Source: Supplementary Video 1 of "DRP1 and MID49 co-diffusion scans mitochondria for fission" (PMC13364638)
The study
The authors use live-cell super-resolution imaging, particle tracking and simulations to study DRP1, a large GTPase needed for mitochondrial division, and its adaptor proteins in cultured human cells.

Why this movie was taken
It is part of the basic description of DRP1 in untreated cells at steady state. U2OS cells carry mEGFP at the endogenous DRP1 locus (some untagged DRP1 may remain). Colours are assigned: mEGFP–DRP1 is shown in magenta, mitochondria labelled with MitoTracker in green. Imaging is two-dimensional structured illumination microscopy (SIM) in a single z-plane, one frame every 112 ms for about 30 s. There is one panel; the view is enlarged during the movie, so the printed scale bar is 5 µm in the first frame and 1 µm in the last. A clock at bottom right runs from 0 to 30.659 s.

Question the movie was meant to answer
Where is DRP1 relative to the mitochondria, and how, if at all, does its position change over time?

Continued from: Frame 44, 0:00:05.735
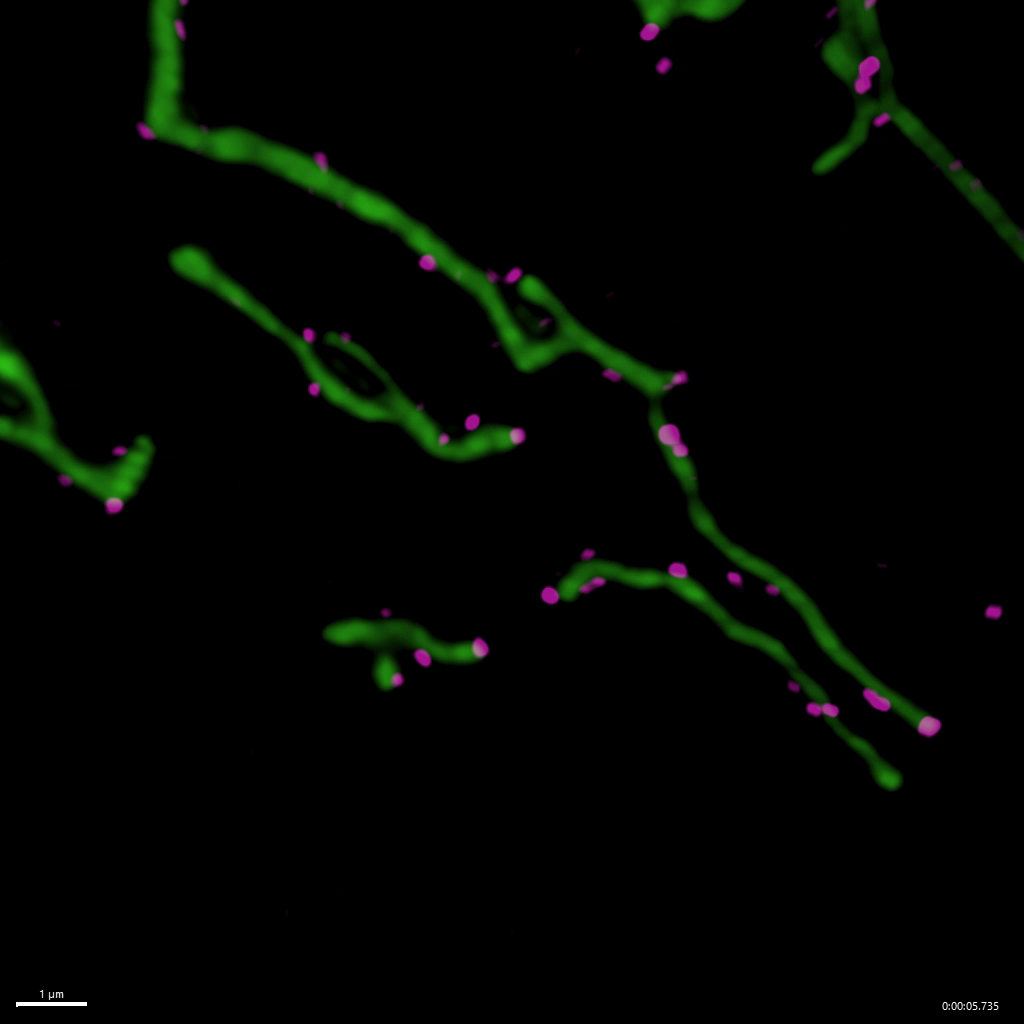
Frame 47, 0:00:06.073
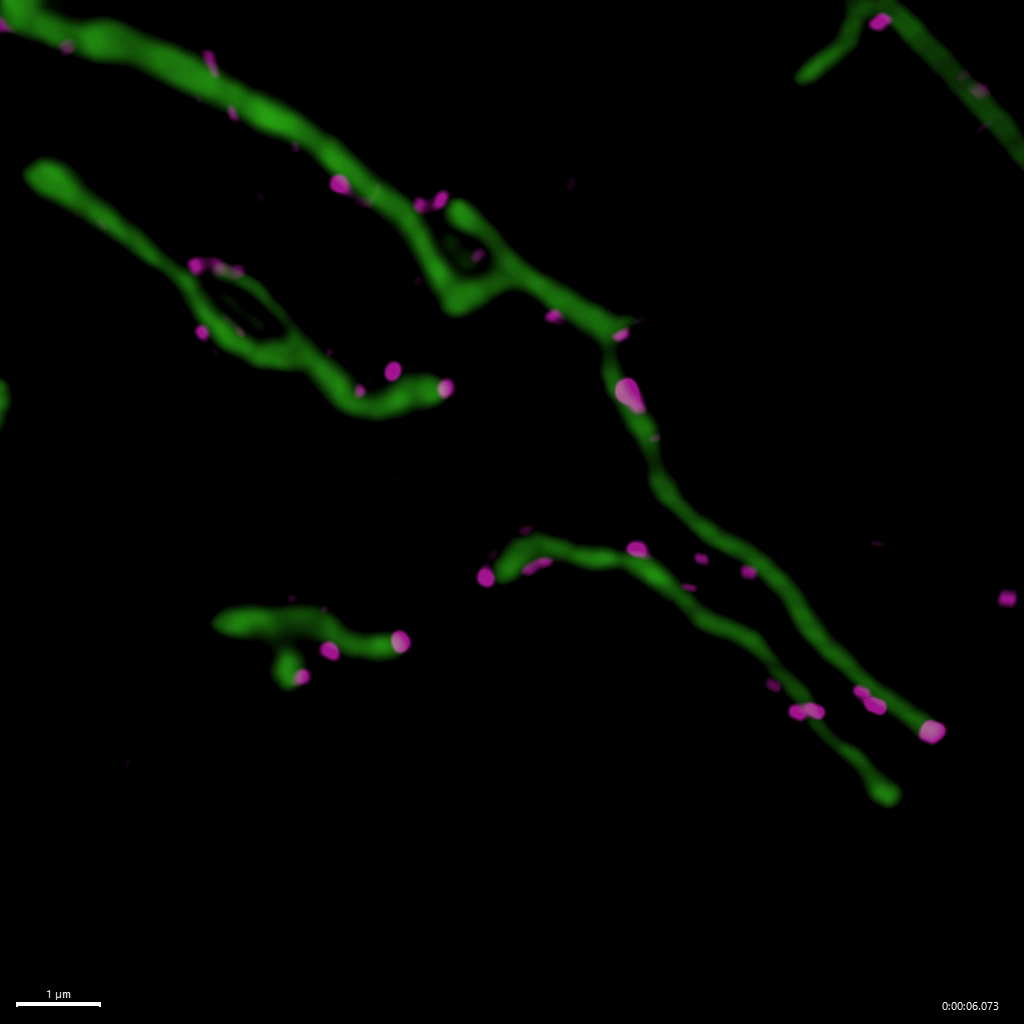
DRP1 is accumulating at the free end of the slender side arm on the forked mitochondrion, the clearest local gain so far. At first one punctum sits on the main tubule at the fork and a weaker one on the arm, about 0.5 µm apart. DRP1 then appears at the arm's tip, and one frame later it extends toward the fork, nearly filling the gap. Because the two original spots keep their spacing, this looks more like new oligomers binding or growing between them than like one spot sliding, although a focus change at the tip could contribute. The tip was already free, so this is not a division seen here.

Elsewhere, the fainter DRP1 spot beside the loop of the long tubule strengthens, while an elongated assembly near that tubule's distal tip resolves into two spots about 0.2 µm apart, through separation or redistribution.

At the candidate constriction, the large assembly and its neighbour now form one wedge-shaped body, strengthening the case for merging, but the tubule remains continuous.

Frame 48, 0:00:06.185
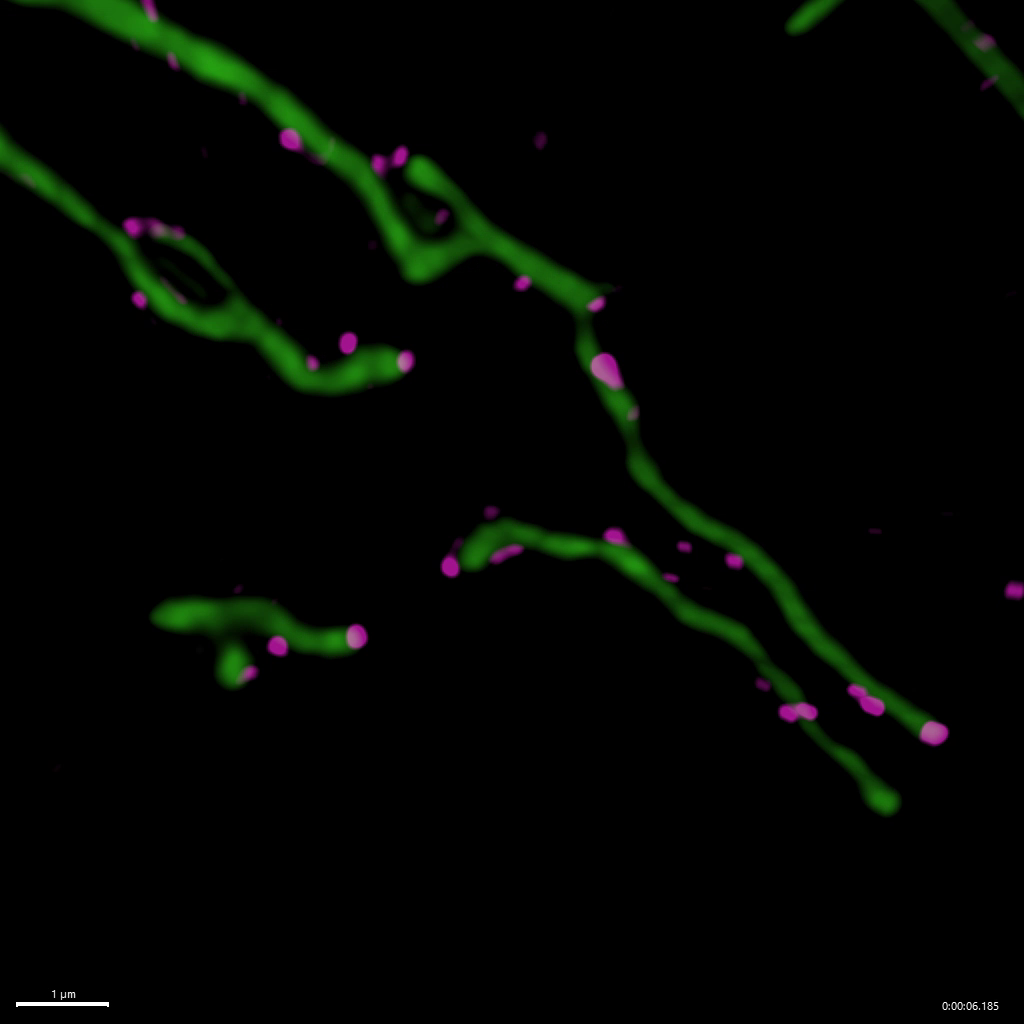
DRP1 mostly holds its arrangement over this single 0.11 s interval, and the mitochondria do not change shape as the view continues to enlarge. The signal bridging the two puncta at the tip of the forked mitochondrion's side arm is still there, with the outer puncta still about 0.5 µm apart. This makes one-frame flicker less likely and modestly supports DRP1 binding or growing between anchored sites.

The two spots near the long tubule's distal tip also remain about 0.2 µm apart, and the large assembly at the candidate constriction stays wedge-shaped on a continuous tubule. Recent local rearrangements have therefore persisted, but show no progress toward division.

Several weak DRP1 signals look clearer, including a short streak along the main tubule opposite the side arm, the small spot farther along the constricted tubule, and one spot in open cytoplasm. One frame cannot distinguish subunit gain from flicker or a focus change, so I would not count these as recruitment yet.

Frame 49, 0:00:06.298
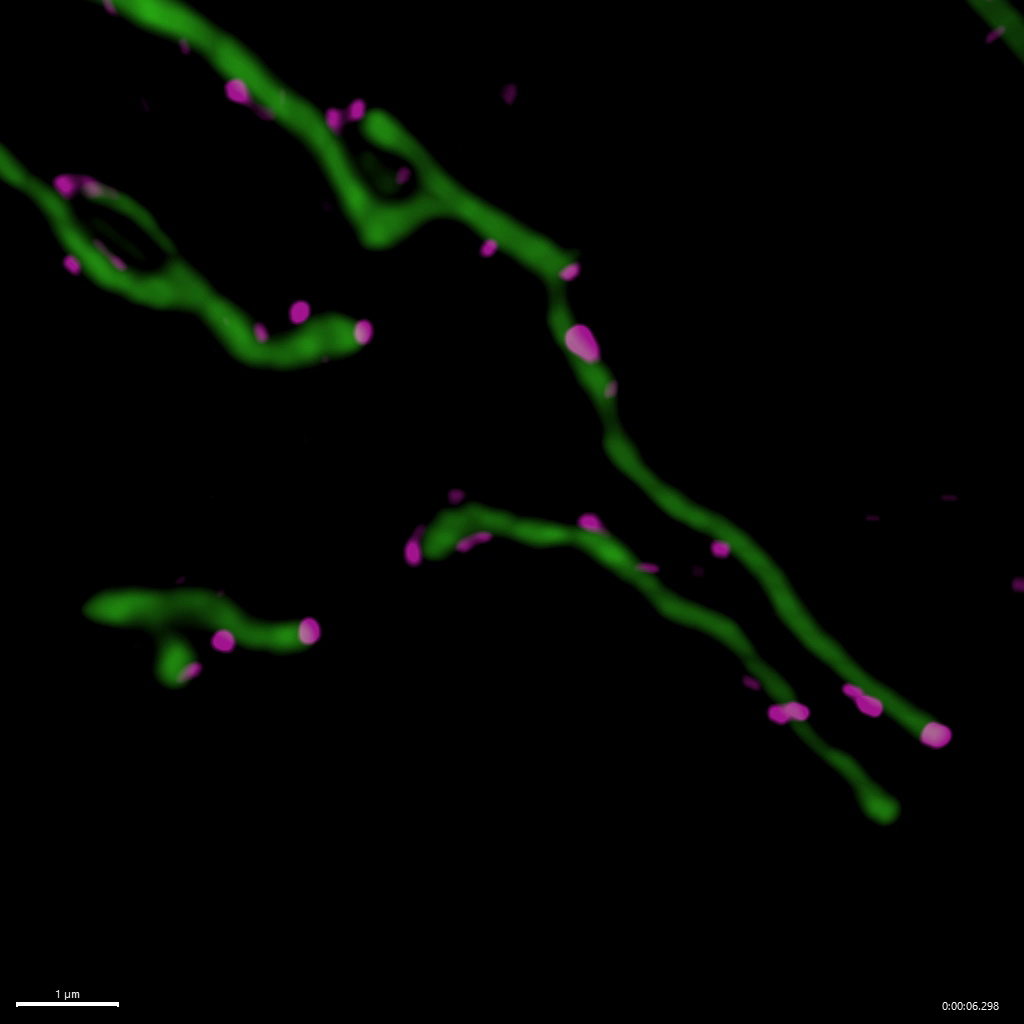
DRP1 is turning over at weak sites while its large assemblies stay anchored, and over this 0.11 s the mitochondria do not change shape. On the side arm of the forked mitochondrion, the outer DRP1 spot has faded, shortening the brighter DRP1-rich stretch from about 0.5 to 0.3 µm, while the punctum at the fork has gained signal. The two together hold almost as much DRP1 as before, so protein may be shifting along the arm toward the fork rather than simply leaving the membrane, though a local focus change could contribute.

Between the two long distal tubules, a small DRP1 punctum has vanished from its place, and a much fainter one now lies about 0.5 µm away. One complex may have been released and moved, but loss of one and appearance of another fits equally well.

Beside the free end of the outer tubule, a bright punctum now runs into its faint neighbour as a short tail, suggesting a small rearrangement. The assembly at the candidate constriction is unchanged, and the tubule there remains continuous.

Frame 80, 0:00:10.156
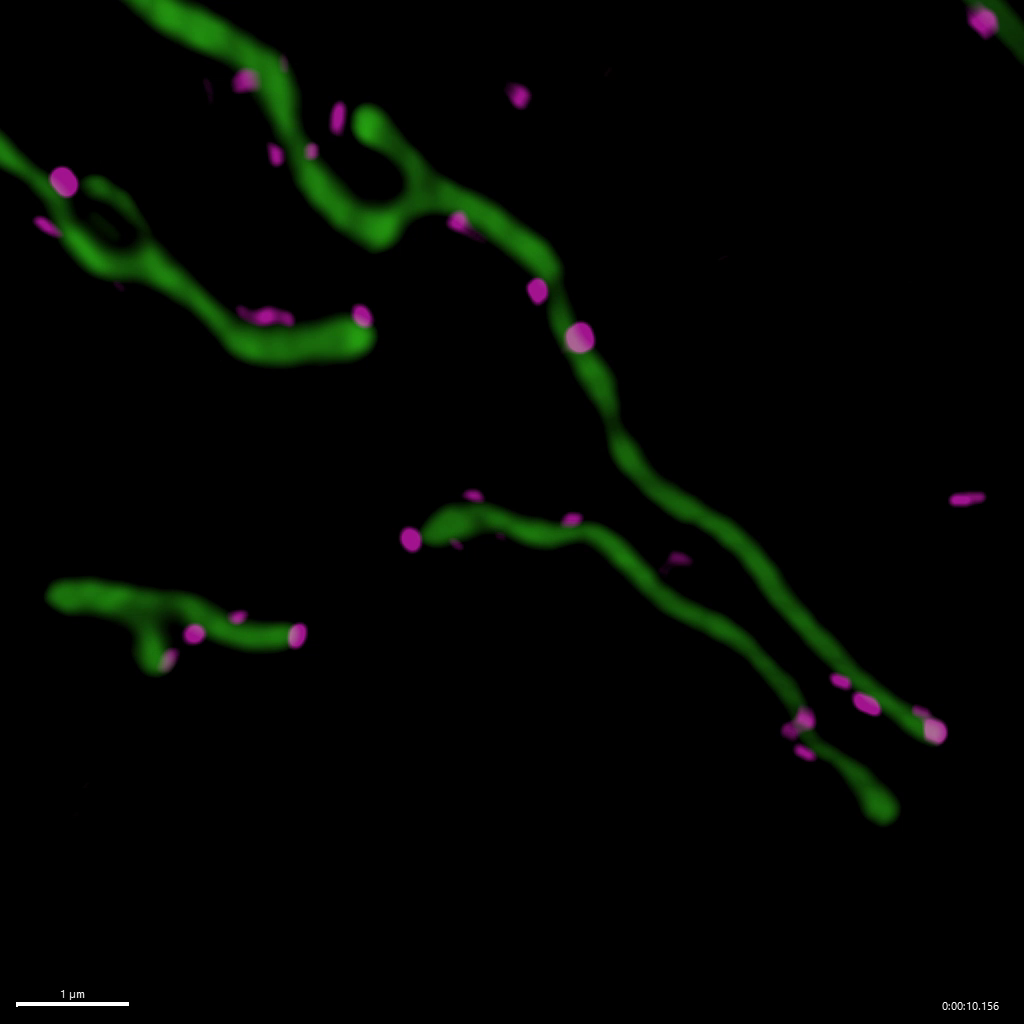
DRP1 assemblies are now changing shape and partners while mostly staying beside mitochondria. On the side arm of the forked mitochondrion, the bridging DRP1 draws back into the punctum at the fork within about 1 s. That punctum gains roughly what the arm loses and then stays large, so lateral movement or subunit transfer into a growing oligomer fits better than release to the cytosol.

Next to the hooked free end of the long tubule, DRP1 briefly draws out into a strand reaching the opposite limb, then resolves into separate spots. On the narrow outer tubule, clustered DRP1 becomes a curved streak, then three puncta. Both suit oligomers rearranging along nearby membranes, although unresolved neighbours would look similar. Near the swollen end of the forked mitochondrion, a punctum lying just off the surface holds for over 3 s, then becomes a streak with its smaller neighbour.

Off the mitochondria, a faint spot brightens in place to a full punctum within about 1 s, by growth or by entering focus.

At the candidate constriction, the neighbouring spot crosses to the other side of the neck at about 9 s and the large assembly becomes rounder, yet the tubule stays continuous. A narrow stretch farther along carries no visible DRP1, so narrowing and DRP1 need not coincide.

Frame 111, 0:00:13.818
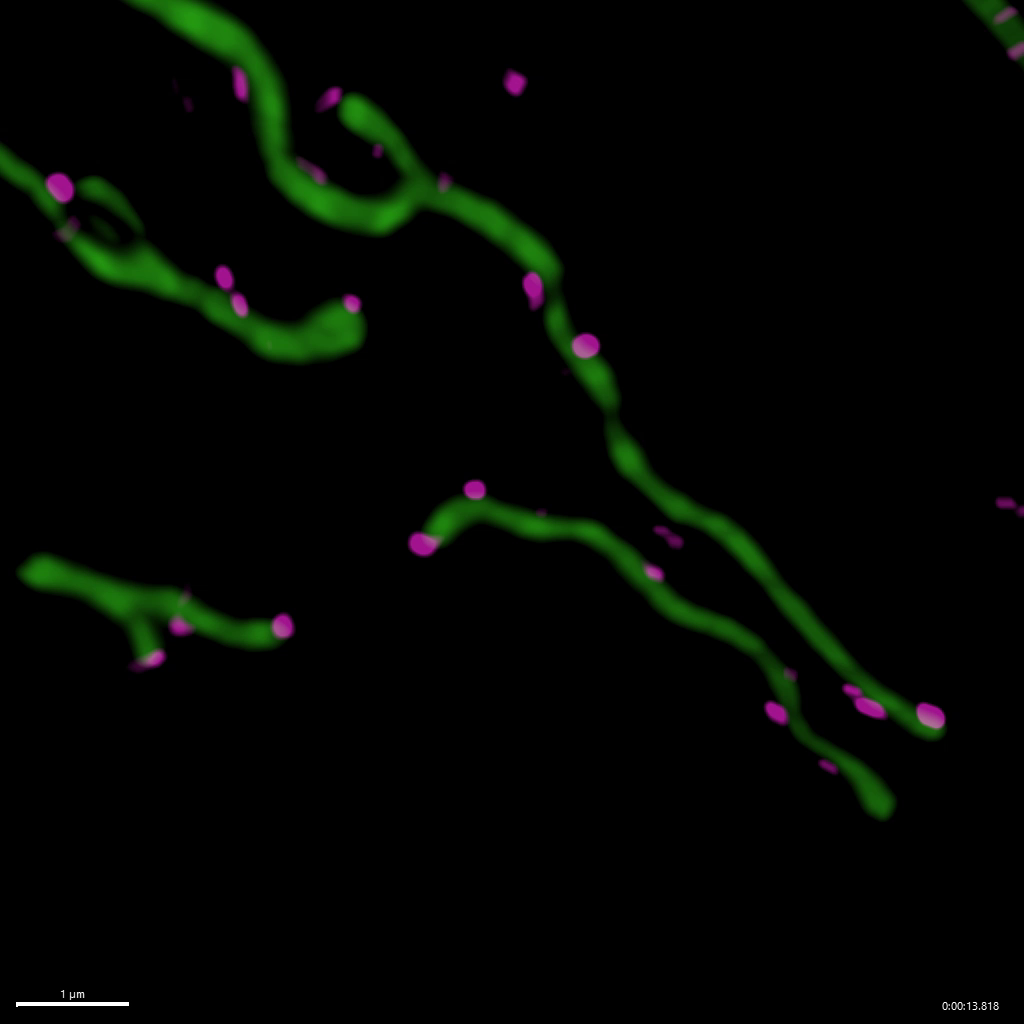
DRP1 assemblies repeatedly join and separate on the mitochondria, so pairing looks reversible, as reported for tagged endogenous DRP1 in U2OS cells (PMC4755738). On the forked mitochondrion, the streak bends, one end touches the tubule, and within about 2 s it gathers into a single body roughly 0.4 µm toward the narrower neck, then resolves into two spots. On the short branched mitochondrion, DRP1 at the stub and the nearby punctum likewise become one elongated body, then two spots again. Lateral movement of membrane-bound oligomers probably explains both, though subunit exchange, bending of the stub toward the tubule or unresolved overlap could contribute.

Larger assemblies persist at tips and the candidate constriction, moving with their tubules, while the three-spot cluster on the outer tubule disperses. The narrow stretch still carries no clear DRP1, and no tubule divides.

One off-mitochondrial punctum, the one that brightened near the distal tubules, drifts outward by about 0.4 µm in irregular steps, much slower than free diffusion; it may ride on a moving, unlabelled organelle.

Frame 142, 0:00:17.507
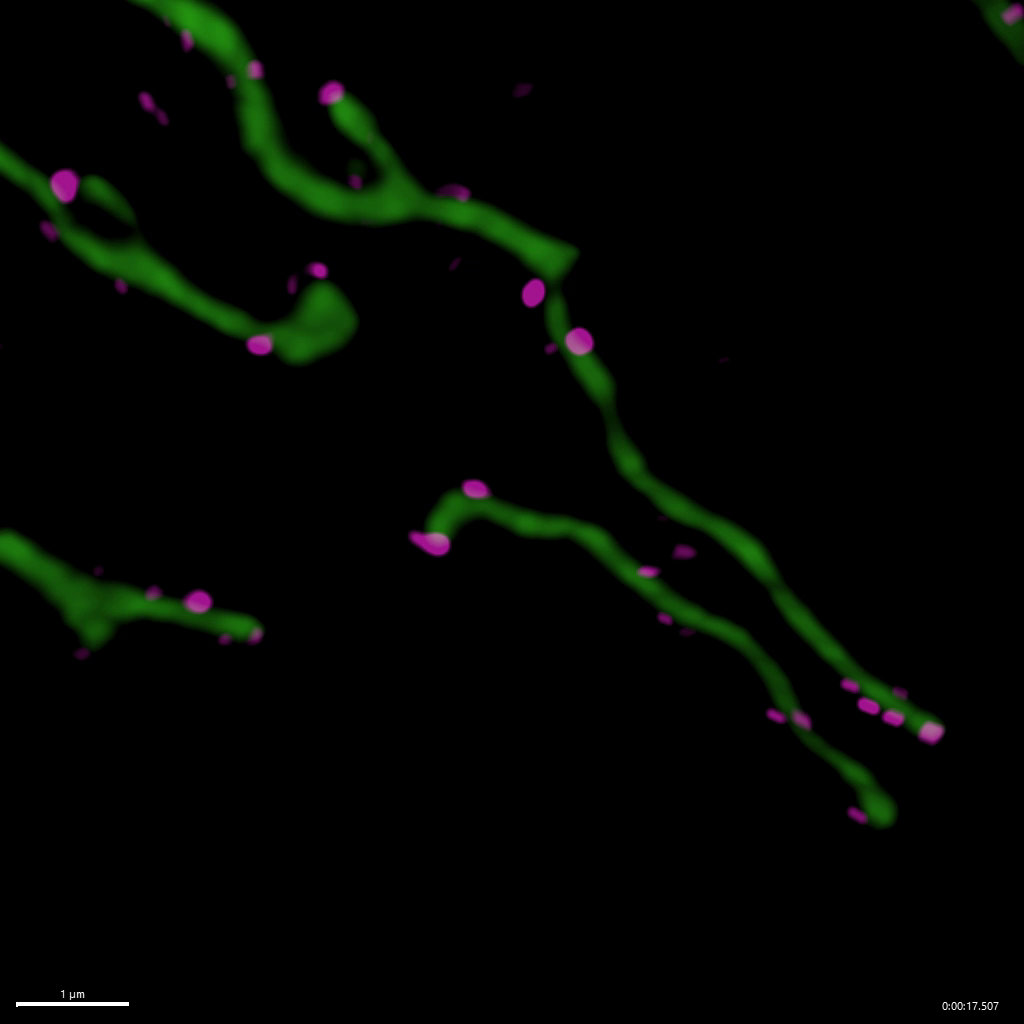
DRP1 assemblies are moving around mitochondria as well as along them. Near the swollen end of the forked mitochondrion, the paired spots rejoin into a streak. A weak spot then appears on the opposite side and strengthens as the first fades, leaving one assembly there, about 0.4 µm closer to the swollen end. On the short branched mitochondrion, DRP1 forms a faint band across the tubule, gathers on the other side and moves toward the tip. Circumferential sliding or oligomer exchange could explain both; the band may be a partial ring, but it does not cut the tubule.

Tip binding is reversible: the tip of the long tubule's slender side arm meets the punctum beside it, which stays attached, whereas the short mitochondrion's tip assembly persists for about 3 s, then largely disappears within 0.6 s. Its side stub also shortens and loses DRP1, though tilting out of focus could contribute.

At the candidate constriction, the tubule is drawn into a pointed corner, suggesting an outside pull, but a thin connection persists beside the two large assemblies.

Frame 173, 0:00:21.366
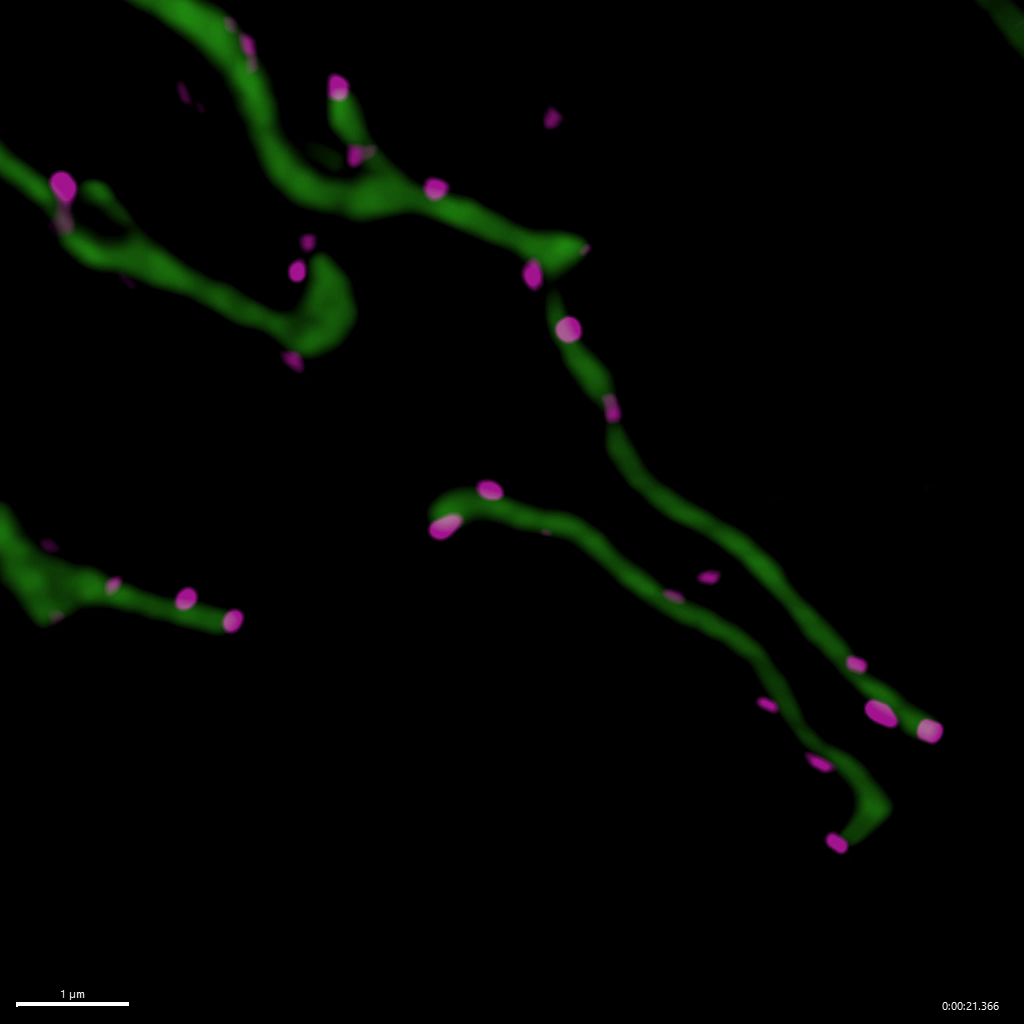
DRP1 is relocating along mitochondria, and one assembly now occupies a neck that had none. A weak spot on the long tubule's flank, probably the large assembly's small neighbour, approaches the narrow stretch below and strengthens there within the last second. That suits lateral movement followed by capture or growth, and suggests narrowing came first at this site. At the stalk of the slender side arm, the punctum beside it spreads a faint band across the stalk at about 21 s, perhaps a partial ring, without cutting it.

At the candidate constriction, the mitochondrial signal between the pointed corner and the lower tubule has nearly vanished, with one large DRP1 assembly on each side. Division may be under way or complete, but the ends have not moved apart and focus could explain the gap.

On the short mitochondrion, tip DRP1 returns by about 19.6 s and persists as the tip pulls back. Two spots near the outer tubule's end join and stay joined for over 2 s, so some mergers last longer than others. At the swollen end of the forked mitochondrion, DRP1 slides from the neck to the swelling's base and dims, while the nearby off-surface pair swaps its brighter end, as if protein shifts between them.

